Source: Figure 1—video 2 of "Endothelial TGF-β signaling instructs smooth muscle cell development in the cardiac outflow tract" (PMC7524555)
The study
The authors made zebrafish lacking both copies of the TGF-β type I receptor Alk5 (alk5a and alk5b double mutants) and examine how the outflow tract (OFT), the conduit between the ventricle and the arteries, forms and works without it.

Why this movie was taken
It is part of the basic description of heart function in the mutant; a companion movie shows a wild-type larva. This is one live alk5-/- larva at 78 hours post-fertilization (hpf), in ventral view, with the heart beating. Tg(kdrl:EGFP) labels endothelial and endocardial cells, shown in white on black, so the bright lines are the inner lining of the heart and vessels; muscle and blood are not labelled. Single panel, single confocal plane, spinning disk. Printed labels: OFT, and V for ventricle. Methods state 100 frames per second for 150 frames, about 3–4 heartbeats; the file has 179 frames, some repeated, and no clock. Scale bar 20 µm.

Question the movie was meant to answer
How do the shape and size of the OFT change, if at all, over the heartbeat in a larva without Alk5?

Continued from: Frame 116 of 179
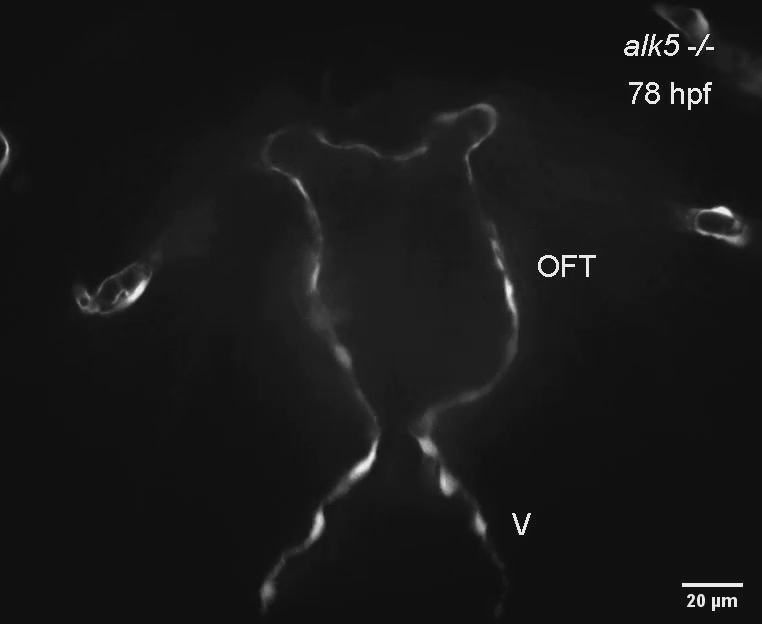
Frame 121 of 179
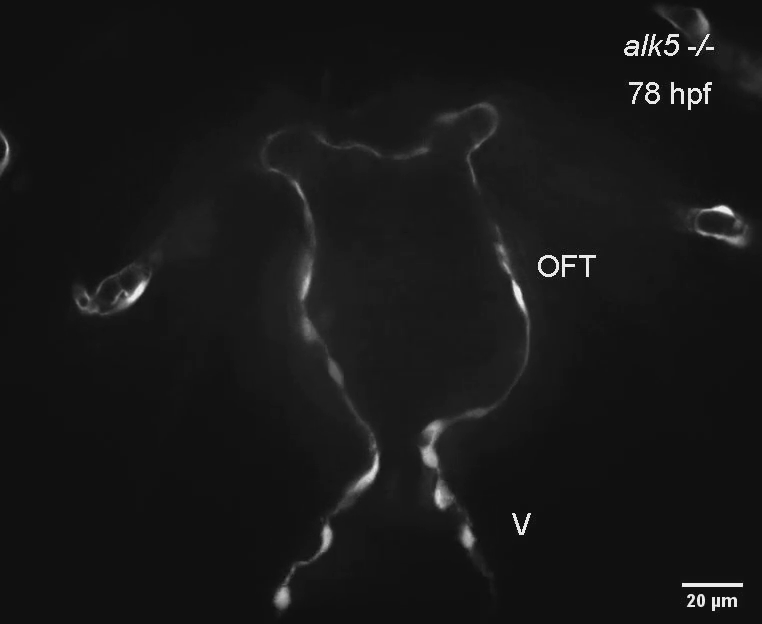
The ventricle is now ejecting in its third beat, and the outflow tract (OFT) stretches because blood enters faster than the arteries drain it. The ventricular walls close by about 8 µm near the bottom of the view, and the endocardial cells on one side of the neck shorten into a crowded stack.

The neck reaches about 14 µm within some 20–30 ms and levels off, while the sac keeps widening, fastest early, from about 64 to 73 µm. This repeats the second beat and fits the idea that muscle or matrix restrains the neck more than the wall beyond it.

The base descends 5–7 µm. OFT endothelial cells nearer the neck move down farther than those near the fixed corners, so the lining is probably being stretched lengthwise rather than sliding as a block, though one cell sharpening shows some movement through the plane.

The tract nearly matches its state about 51 and 102 frames earlier, so loading without Alk5 is consistent over three beats, with no progressive dilation.

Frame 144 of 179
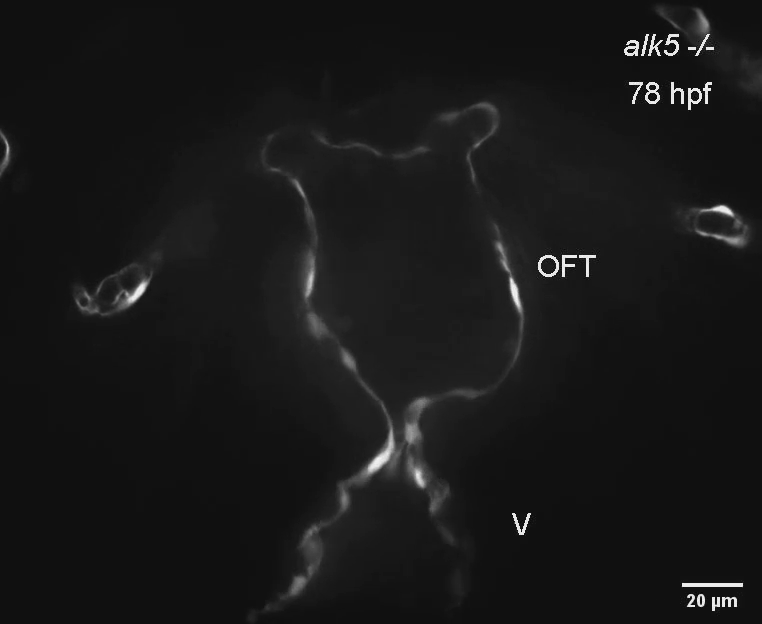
The ventricle completes its third ejection and starts to relax, so the outflow tract changes from storing blood to releasing it. The sac widens from about 73 µm to a plateau near 77 µm, then narrows to about 70 µm, fastest at the end. With earlier peaks near 78 and 76 µm, the mutant wall shows no ratcheting over three beats.

The neck narrows from about 14 to 5 µm, beginning while the sac is still widening and the ventricular walls are still closing, which again favors muscle squeeze. The adjoining endocardium crumples into folds, as a lining does when muscle shortens beneath it. This early narrowing probably limits backflow through an immature valve, although a gap remains as recoil begins; faint strands in it may be valve tissue or a shift in plane.

The base rises about 7 µm, starting before most of the sideways recoil, and one ventricular lining swings outward last, as expected when muscle lets go. The roof and corners stay fixed.

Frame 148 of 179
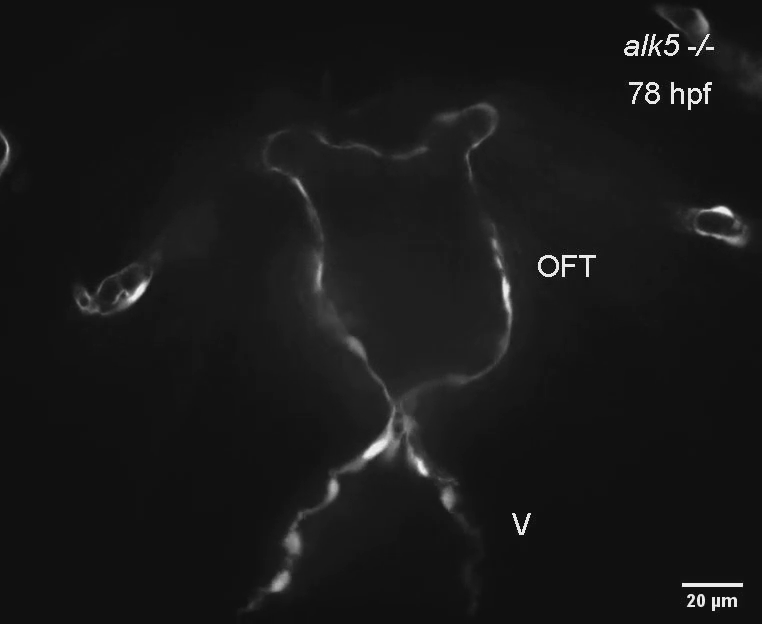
The ventricle relaxes into its third early diastole, and the mutant outflow tract (OFT) recoils while its outlet closes. The ventricular linings swing about 10–12 µm apart below the neck, and the crumpled endocardium pulls out into separate cells joined by thin stretches as the muscle beneath lets go.

Closure is lopsided: the lining under the overhanging shoulder crosses most of the 5 µm gap, while the opposite lining hardly moves, until they meet at the OFT-facing end. Tract pressure probably presses the more mobile side across. Fine strands span the gap throughout and then the pocket beneath. Their return at this phase fits immature valve tissue, but an OFT wall cell again blurs, so cyclic movement through the plane could also reveal them.

The sac narrows steadily from about 70 to 63 µm and its base rises about 5 µm, while the roof and corners hold. Recoil timing thus repeats over three beats without Alk5. Most of it again precedes full contact of the linings, but not the arrival of the strands, which may already hinder backflow.

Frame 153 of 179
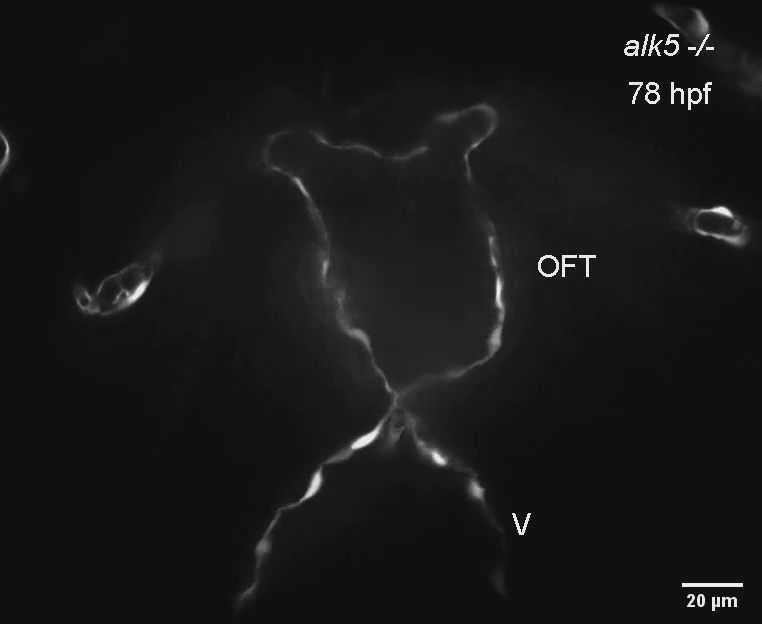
The ventricle is filling in its third diastole, and the outflow tract (OFT) completes its recoil against a closed outlet. The ventricular linings swing about 15 µm or more apart below the neck, and rounded endocardial cells draw out into spindles as relaxing muscle and incoming blood stretch the lining.

The linings stay in contact at the OFT-facing end, while the looped strands of probable valve tissue beneath spread slightly as the ventricular side is pulled open. This last portion of OFT blood therefore probably runs on into the arteries, barring a leak outside this plane.

The sac narrows from about 63 to 57 µm and its base rises about 3 µm, while the roof and corners hold. Its straighter wall buckles and the shoulder becomes more angular, so the lining is slackening. The folds suggest that tissue outside the endothelium, probably matrix or muscle, drives some of the recoil. The sac returns to nearly the same minimum for a third time, so without Alk5 the wall keeps no measurable residual stretch over these beats.

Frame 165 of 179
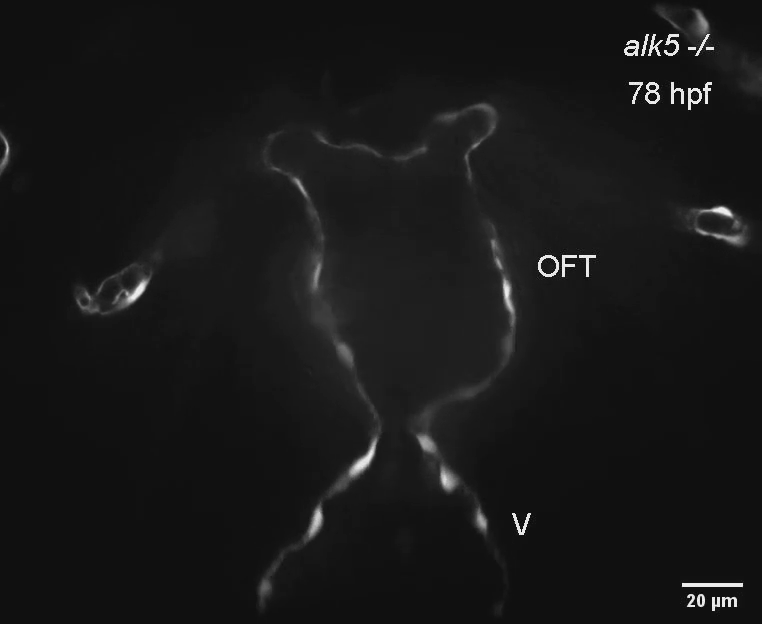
The ventricle reaches its fullest and begins a fourth contraction, so the outflow tract (OFT) starts storing blood again. The valve linings part first, to about 6 µm while the ventricle is still at its broadest, and the base drops some 5–6 µm, yet the sac widens only slightly.

The half-open neck then barely changes for about 40 ms. One of these frames is a repeat, but the others are distinct, and the endocardial cells creep only slightly through them, so the heart really pauses between filling and ejection. The same pause preceded the earlier ejections, which fits a late push from the unseen atrium that nudges the valve apart before the ventricle contracts.

The neck next widens to about 12 µm as the ventricular walls close by roughly 8 µm, and the base descends about 4–5 µm more, probably pulled by muscle. Ejected blood probably restores tension, because the sac broadens from about 57 to 63 µm and its buckled wall smooths. One OFT cell blurs and the valve strands vanish, so the plane shifts too. The roof and corners hold: the mutant wall reloads from the same resting shape.

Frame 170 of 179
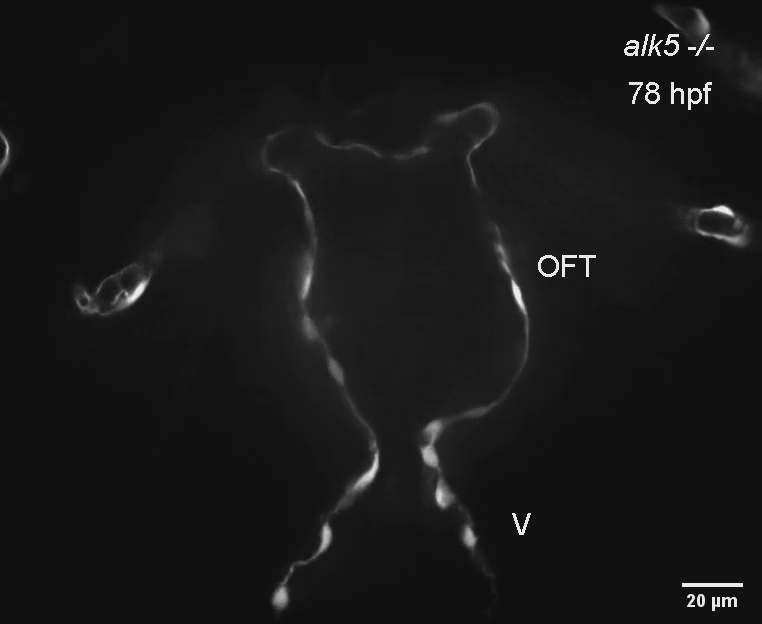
The ventricle is now ejecting in its fourth beat, and the outflow tract (OFT) stretches because blood probably enters faster than the arteries drain it. The ventricular walls close by about 9 µm near the bottom of the view. The endocardial cells on one side of the neck shorten into a stack, while the opposite lining kinks, as contracting muscle would cause.

The mid-sac broadens from about 64 to 73 µm, with both side walls moving outward similarly. The base descends about 4–5 µm, but the OFT cells nearest the corners barely shift, so the lining lengthens as well as widens. One cell sharpens, so the plane moves too.

The neck widens from about 12 to 14 µm alongside the sac within some 30 ms and then levels off, nearly the same course as in the second and third beats. Muscle or matrix around it may therefore set the same limit each time, although the wall only modestly outruns the neck within this interval.

The sac nearly matches its size at this phase in the three previous beats, so the mutant wall still stretches repeatably.

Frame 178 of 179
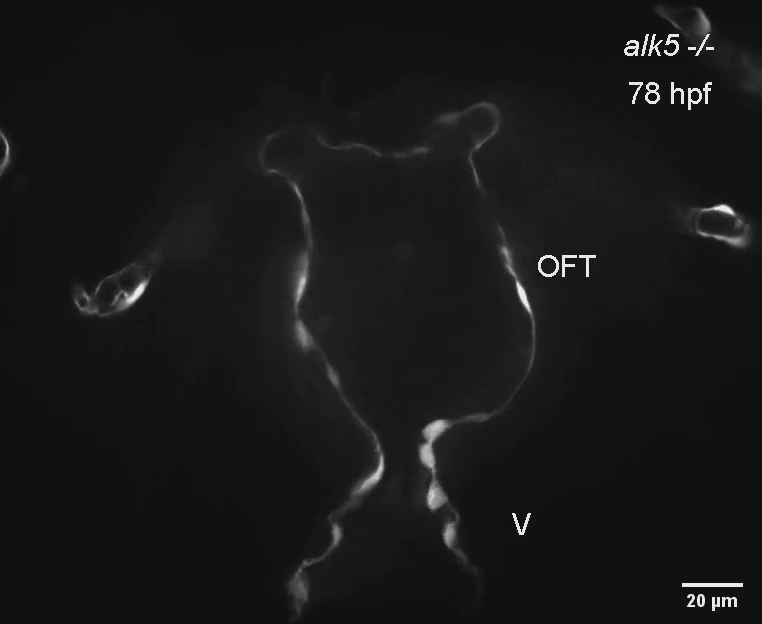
The ventricle is in late ejection of its fourth beat, and the outflow tract (OFT) is nearing its fullest point again. The ventricular walls close by about 9 µm below the neck, and the endocardial lining folds into steps as its cells bunch, as expected when the muscle beneath shortens.

The sac widens from about 73 to 77 µm, mostly early, then slows while the walls keep closing. Runoff into the arteries is therefore probably catching up with inflow, or the wall is stiffening as it stretches. The neck meanwhile narrows from about 14 to 12 µm. Because the sac is still widening, reversed pressure is unlikely to be the cause, so muscle squeeze remains the better explanation. The base has almost stopped descending, and the roof and corners hold.

The sac again approaches the 76–78 µm of earlier peaks. Without Alk5, the tract thus swings repeatably from about 57 to 77 µm, with three full recoils seen; whether that is excessive needs the wild type.

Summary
The ventricle ejects blood in pulses. The outflow tract (OFT) takes up part of each pulse by stretching, then recoils and probably passes it on to the arteries; flow is unlabelled here, so this is inferred. Assuming 179 frames span about 1.5 s, one beat lasts about 50–51 frames, or 0.42 s. Late in filling, the base descends a few micrometres and the valve linings stand half-open for about 40 ms (frames 10–13, 61–63, 109–113, 159–163), perhaps pushed by the unseen atrium. Ventricular contraction then opens the neck to 12–14 µm (frames 15–19, about 0.12–0.16 s), pulls the base down further and widens the sac to about 77 µm (near frame 31, about 0.26 s). The neck narrows before the sac does. As the ventricle relaxes (frames 44–54, about 0.37–0.45 s), the sac recoils to about 57 µm and the valve linings meet. The ventricle then refills, and its bunched endocardial cells spread out. The cycle repeats with recoils ending near frames 103 and 153 (about 0.86 and 1.28 s), and the fourth ejection is nearly at its peak at frame 178.

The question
Yes, OFT size and shape change strongly. The mutant tract swings from about 57 to 77 µm at its widest span, roughly 35% of its minimum, and lengthens as its base descends, so its area in this plane grows by about 70%. It goes from a crinkled, smaller sac (frames 54, 103, 153) to a smooth, broad one with an overhanging proximal shoulder (frames 32, 178). The roof and distal corners hardly move. Peaks near 77 µm and full recoil show no progressive dilation over three complete recoils. In the companion wild-type movie the tract swings from about 34 to 45 µm, roughly 30%, so this mutant's OFT is about 1.7 times wider at every phase and moves almost twice as far, although its fractional widening is similar. That is one larva of each genotype in one plane; more larvae are needed to assign the difference to Alk5.

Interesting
1. About two-thirds of the recoil precedes full contact of the valve linings, but faint strands, probably leaflet tissue, already cross the neck when only about 40% has occurred (frames 44, 93, 144). In the companion brightfield movie of this larva, no dark column of blood is visible in the neck during most of the recoil, so large backflow is unlikely, though a thin or cell-poor leak remains possible. In other wild-type larvae OFT flow still reverses briefly until about 144 hpf [PMC6779468]. Labelled red cells imaged at high speed in mutants and wild types would decide.

2. The neck narrows while the sac still widens (frames 32, 81, 178). Contracting muscle probably squeezes the outlet and helps an immature valve. I am moderately confident, as movement through the plane contributes. A muscle reporter with fast volumetric imaging could test it.

3. The proximal wall takes nearly all the stretch, then its lining buckles as it recoils. Tissue outside the endothelium probably still supplies elastic force without Alk5, while the distal end is tethered. The uneven stretch is fairly certain, its cause is not. Elastin and smooth-muscle labelling, plus strain maps after stopping the heart or cutting the distal attachments, would help.

